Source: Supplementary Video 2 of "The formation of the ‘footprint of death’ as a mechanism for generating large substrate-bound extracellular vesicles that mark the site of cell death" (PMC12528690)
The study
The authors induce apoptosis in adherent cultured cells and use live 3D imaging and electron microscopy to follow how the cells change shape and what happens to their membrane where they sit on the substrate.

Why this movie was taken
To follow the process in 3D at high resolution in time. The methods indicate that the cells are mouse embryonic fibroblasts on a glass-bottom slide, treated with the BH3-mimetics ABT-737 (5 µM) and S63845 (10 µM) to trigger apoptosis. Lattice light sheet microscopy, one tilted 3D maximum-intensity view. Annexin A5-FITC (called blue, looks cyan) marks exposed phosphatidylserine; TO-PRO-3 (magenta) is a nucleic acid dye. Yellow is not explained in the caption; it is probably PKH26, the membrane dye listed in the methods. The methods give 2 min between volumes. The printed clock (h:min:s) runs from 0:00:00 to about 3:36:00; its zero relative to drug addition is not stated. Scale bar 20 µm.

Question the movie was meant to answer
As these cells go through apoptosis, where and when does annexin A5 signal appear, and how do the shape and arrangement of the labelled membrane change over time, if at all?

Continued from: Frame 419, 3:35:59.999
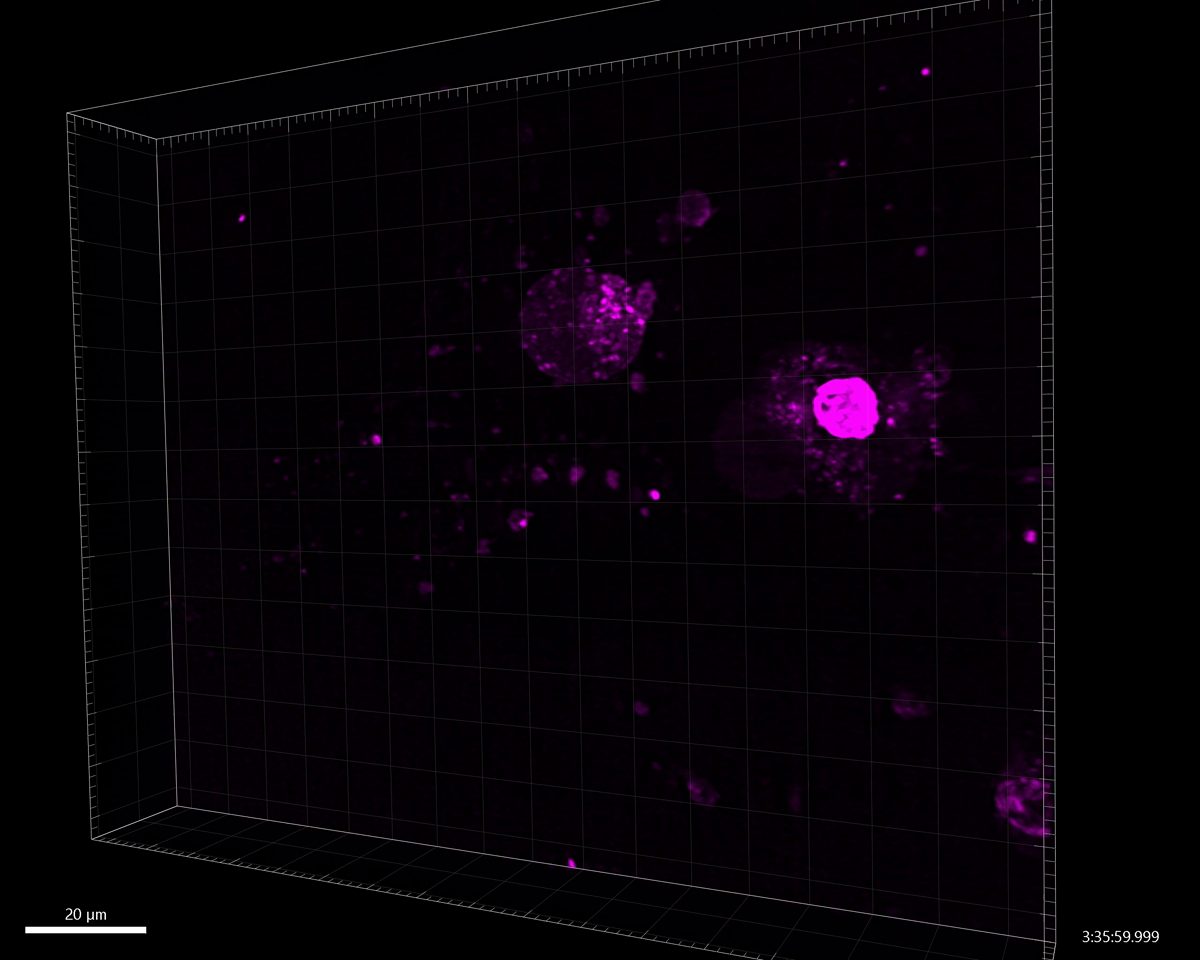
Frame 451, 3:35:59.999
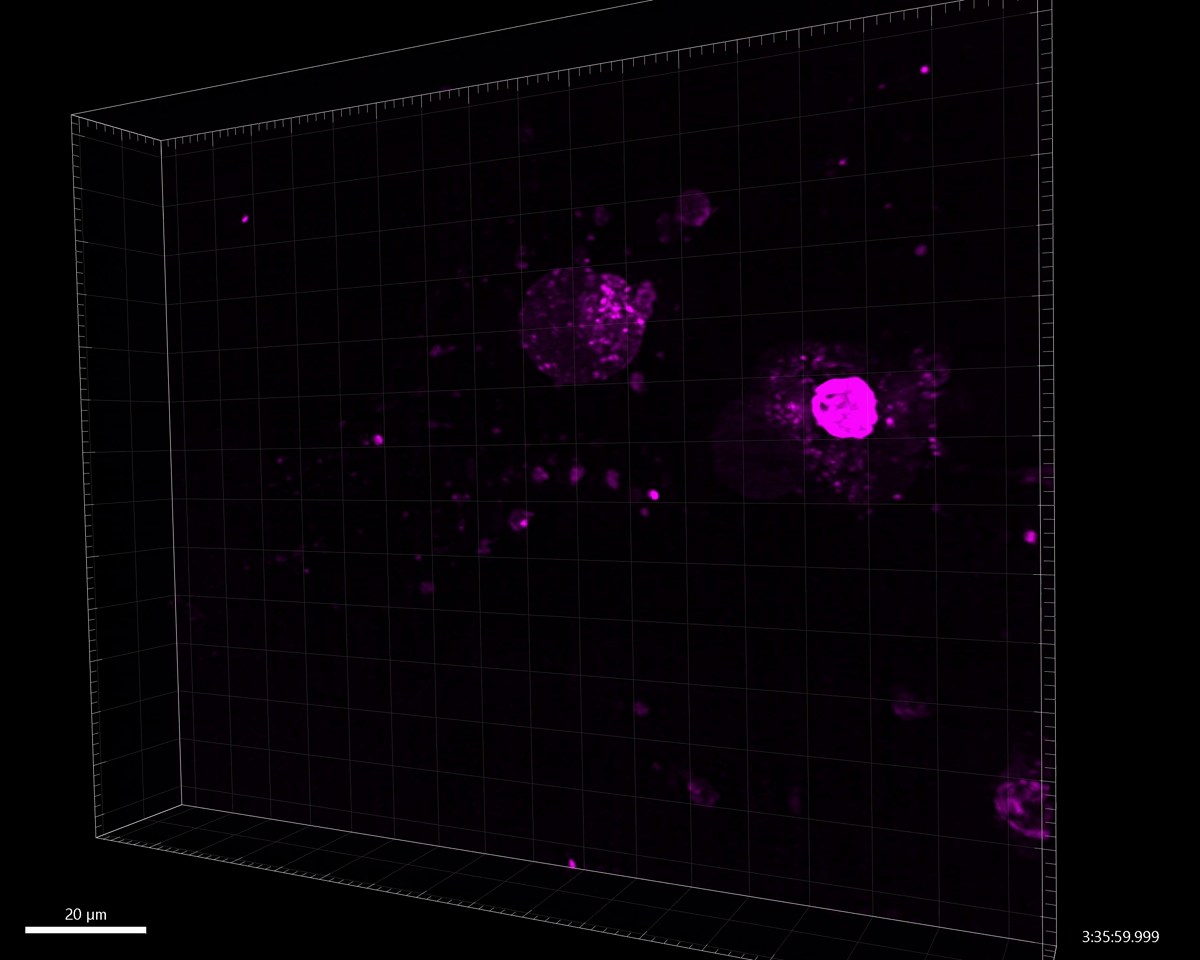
The dying fibroblasts do not change here: the clock stays at 3:35:59.999 and the same volume, showing only TO-PRO-3, is turned slightly back and forth, so small shifts between structures are perspective rather than movement.

The turn adds a modest check on where the nucleic acid sits. The central cell's nucleus stays grouped with the granules of the retained body, and the blister keeps only its faint, even haze beside it. The ballooned fragment keeps its granules gathered toward one side with no nucleus, as expected if it is cytoplasm pinched off from the cell. The nucleus is still one piece, though its signal is close to saturated, so fine chromatin detail may be hidden.

The lower body shows curved, streaky staining rather than a compact nucleus, but it is cut by the edge of the volume, so how permeable that cell has become remains open.

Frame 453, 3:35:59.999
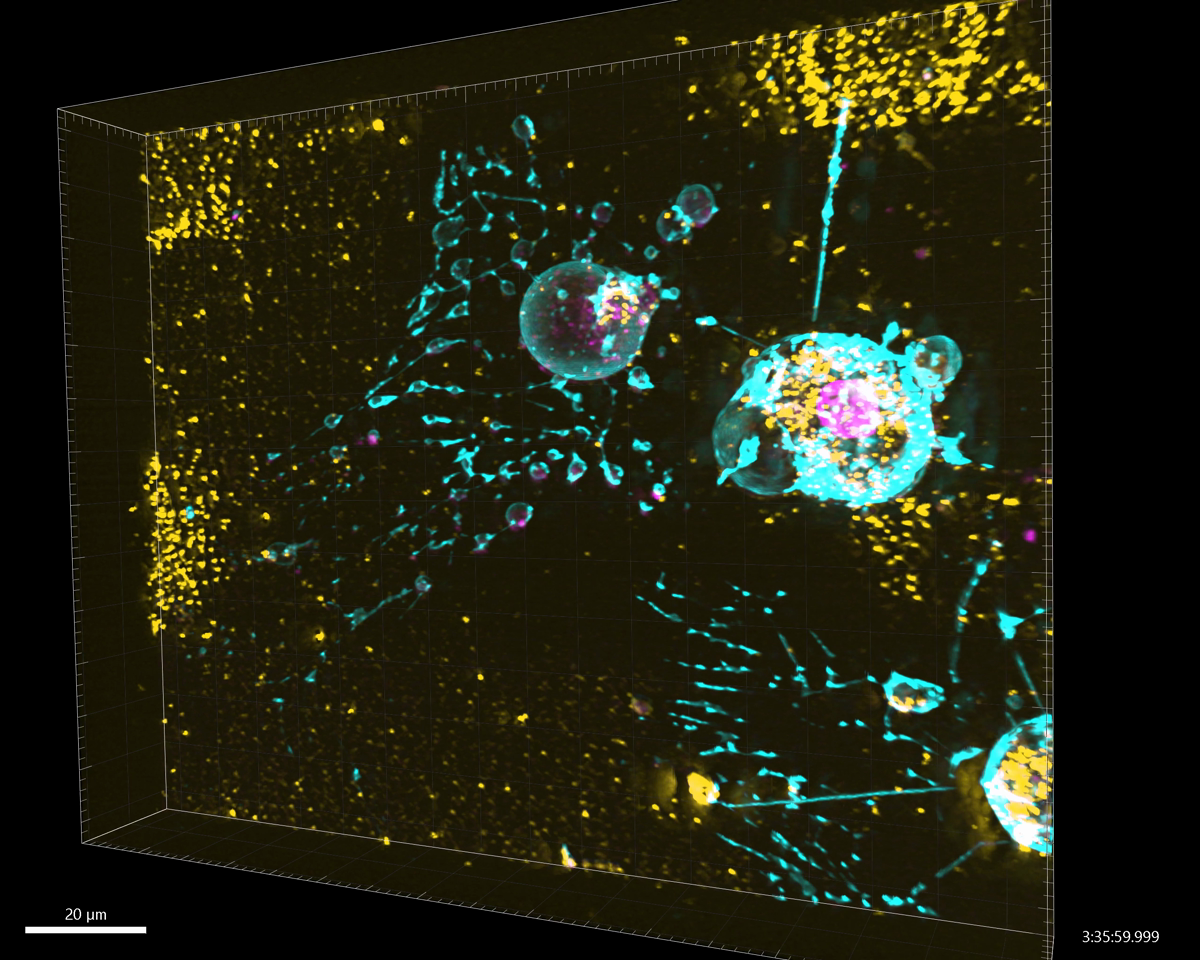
The dying fibroblasts do not change here: the clock is held, and the same volume is turned with all three labels restored.

Seen together, the labels show how each dying cell divided itself. The central body keeps its nucleus and most of its PKH26-positive puncta inside a phosphatidylserine-exposing surface. Its abandoned strands carry annexin A5 but few puncta, as expected if contraction drew organelles inward and left thin membrane tubes anchored to the glass. Some larger pieces left behind do hold puncta: the ballooned fragment, where they crowd on the side of its TO-PRO-3 granules, and a smaller annexin-rimmed fragment in the lower cell's footprint.

Bleed-through now looks a weaker explanation for those granules, because the upper neighbour's bright puncta gave almost no signal with TO-PRO-3 alone. Dye that entered leaky membrane and bound RNA or organelles is more likely.

A beaded, annexin-positive strand runs from near the central body to that neighbour's edge, yet the neighbour stays largely unlabelled. Around the lower cell, a long, straight strand still reaches from near the body to a puncta-rich fragment, consistent with its later death.

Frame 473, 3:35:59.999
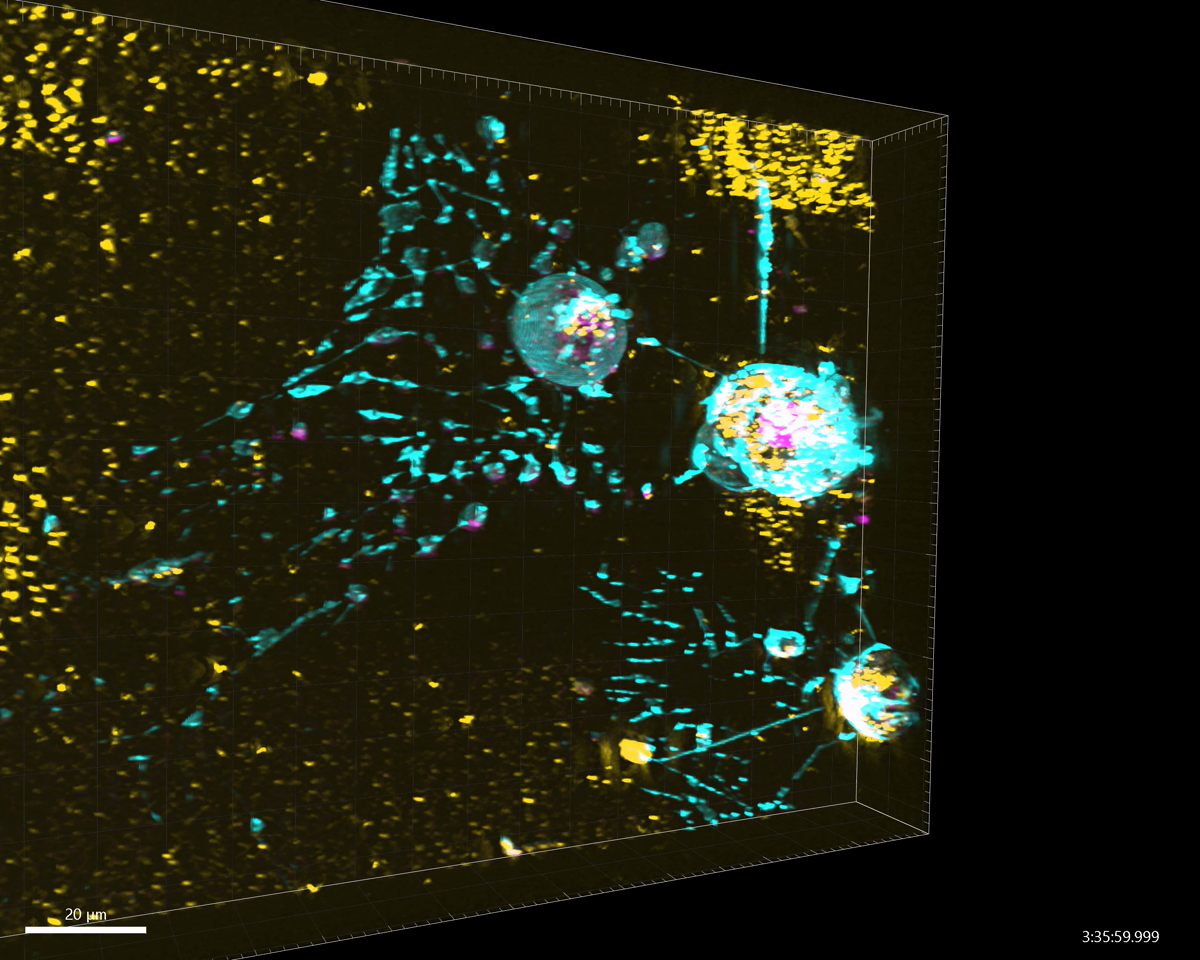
The dying fibroblasts do not change here: the clock stays at 3:35:59.999 and the same volume is turned to the opposite side.

The second viewpoint supports the idea that each cell split into a rounded body and a membrane footprint. The central nucleus stays inside the annexin A5 outline from both sides, so it is probably enclosed rather than merely overlapping in projection. The ballooned fragment stays round, as expected for a sphere swollen by water, with its puncta and granules still clustered.

The lower body now appears as a rounded, puncta-filled mass under a strong annexin A5 cap, though the volume's edge still cuts it. Several strands converge toward it, strengthening my view that it made the later-labelled footprint.

Between the two bodies, a tapering group of puncta carries almost no annexin A5. It may belong to another cell that is still alive, but its border cannot be traced.

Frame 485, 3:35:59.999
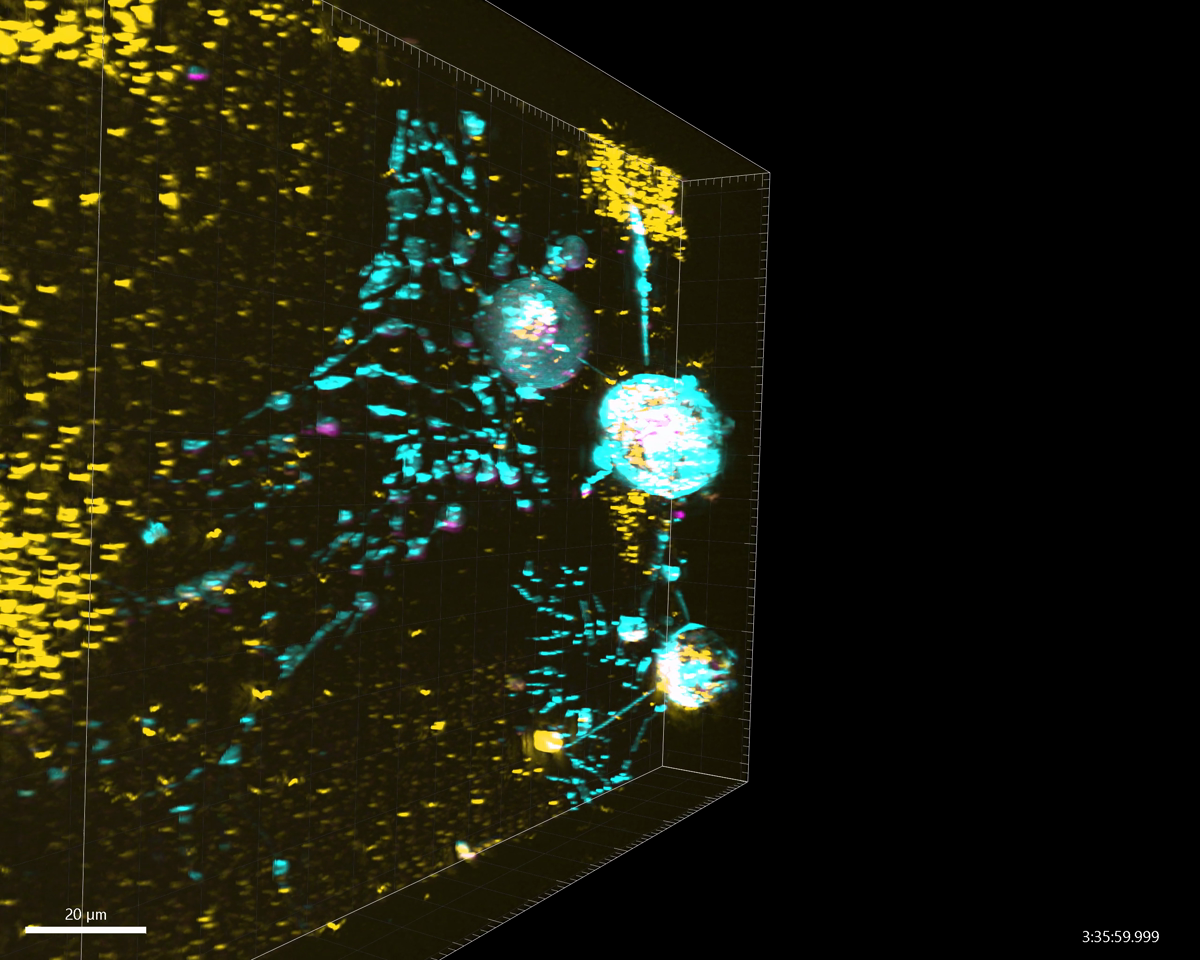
The dying fibroblasts do not change here: the clock is held at 3:35:59.999 and the volume is turned to a steeper angle.

The turn gives a check on height. The lower cell's annexin A5-positive footprint narrows by roughly 40%, as a sheet lying on the glass should, while the ballooned fragment and lower rounded body lose only about 15% or less. This supports contraction lifting cytoplasm into rounded bodies while most phosphatidylserine-exposing strands stay flat, probably held by old adhesions.

The upper neighbour's PKH26 puncta also narrow strongly, so that cell is still spread, consistent with being alive. The tapering group below the central body narrows too, favouring a flat, annexin-poor cell over material hanging from the body, though its border remains untraceable.

The central body's blister is now largely hidden against it, so its apparent loss is overlap rather than collapse or rupture.

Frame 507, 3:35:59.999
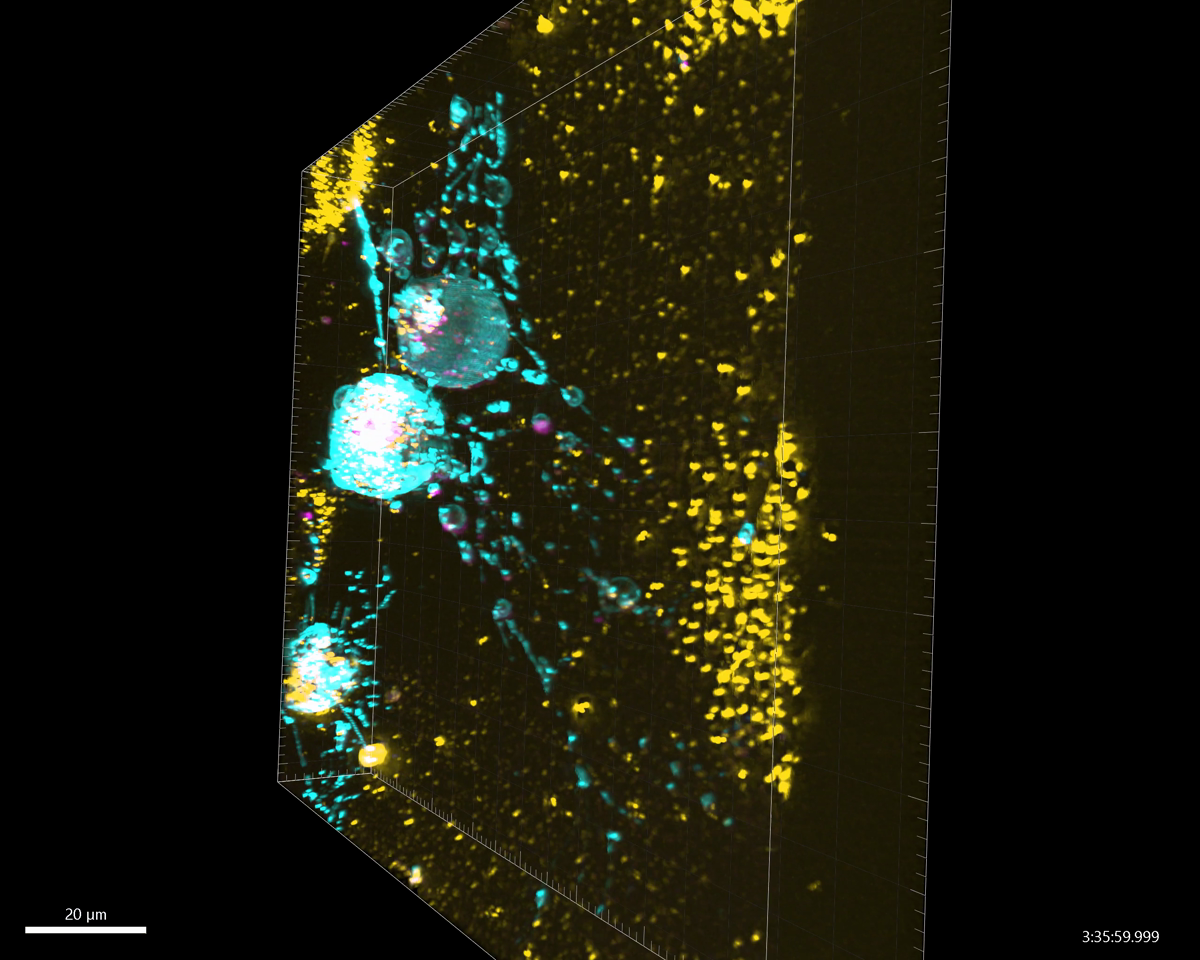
The dying fibroblasts do not change here: the clock is held while the volume turns through edge-on and apparently on to the glass side.

The side profile confirms the height difference I inferred. The footprint strands, the upper neighbour and the tapering group lie in one thin layer near the glass, while the central body rises at least 16 µm. Its top is flat and coincides with the upper limit of the imaged volume, so its full height is cut off and part of its annexin A5 shell is missing from this view. The ballooned fragment rises nearly as high. Contraction has thus exchanged a flat cell for a tall body, leaving phosphatidylserine-exposing membrane on the substrate.

The ballooned fragment is polarised: its puncta and granules sit toward the glass, and a clear annexin A5-bounded dome bulges into the medium. Its organelles are probably held by remaining adhesion or cytoskeleton, or have settled, while water expands the free surface.

One annexin A5-positive speck lies several micrometres above the spread cell at the far side, so some dying membrane has probably detached, or rests on that cell. Most vesicles, however, stay near the glass.

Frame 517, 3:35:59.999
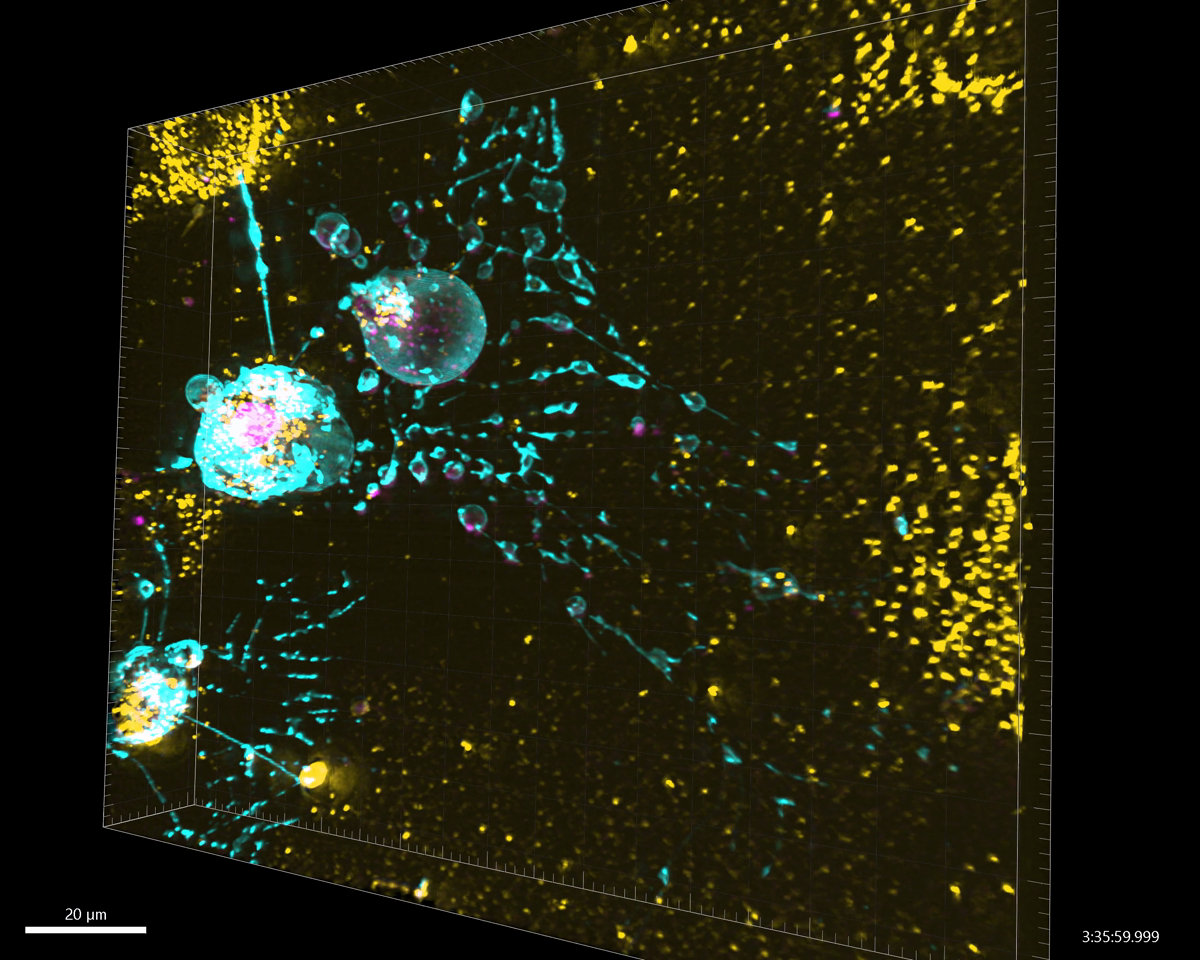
The dying fibroblasts do not change here: the clock is held while the volume turns from near edge-on to a more open view, and the blister reappears beside the central body, confirming that overlap had hidden it.

The opened footprint shows how the abandoned membrane is dividing. Many annexin A5-positive vesicles are lemon-shaped, with fine tails along the line of the strand, and several still sit in rows joined by thin threads. This fits pearling, in which a membrane tube gathers its contents into swellings while the necks between them narrow, so some swellings are probably not yet separate vesicles. The lower cell's footprint remains mostly short, narrow dashes with few swellings, consistent with its later death.

A small, thin-shelled sphere sits opposite the central body's main blister. It is probably the rounded piece of old debris that has stayed at this rim since before the cell contracted, now about 8 µm wide and thinner-shelled, rather than a second bleb.

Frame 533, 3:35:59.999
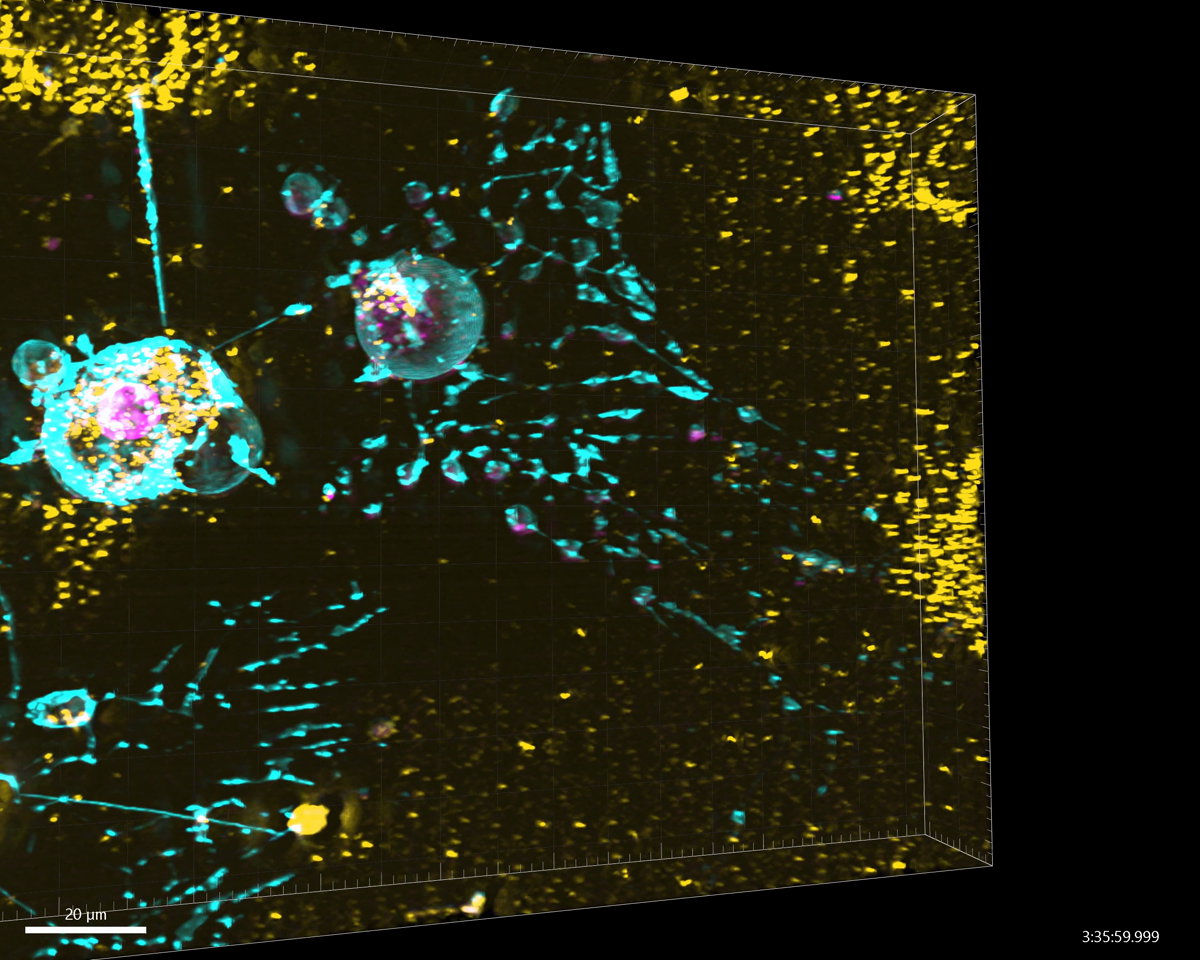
The dying fibroblasts do not change here: the clock is held while the volume turns so that the opposite side comes nearer.

The turn separates a fragment from the lower cell's body that had overlapped it. It is elongated, roughly 10 µm long, with an annexin A5 rim around a few PKH26 puncta, and footprint strands meet it at its ends. This cell, too, has therefore probably left a piece of organelle-containing cytoplasm on the glass, but this one has not ballooned.

A fine thread still runs from the central body to a lemon-shaped swelling close to the ballooned fragment, with a small gap beyond. It is the finer fibre that ran beside the thicker one, and it outlived that one's break at 3:07-3:16, so fibres of one cell fail at different times. The small debris-derived sphere opposite the blister keeps touching the body through the turn, as expected if it is stuck to the surface.

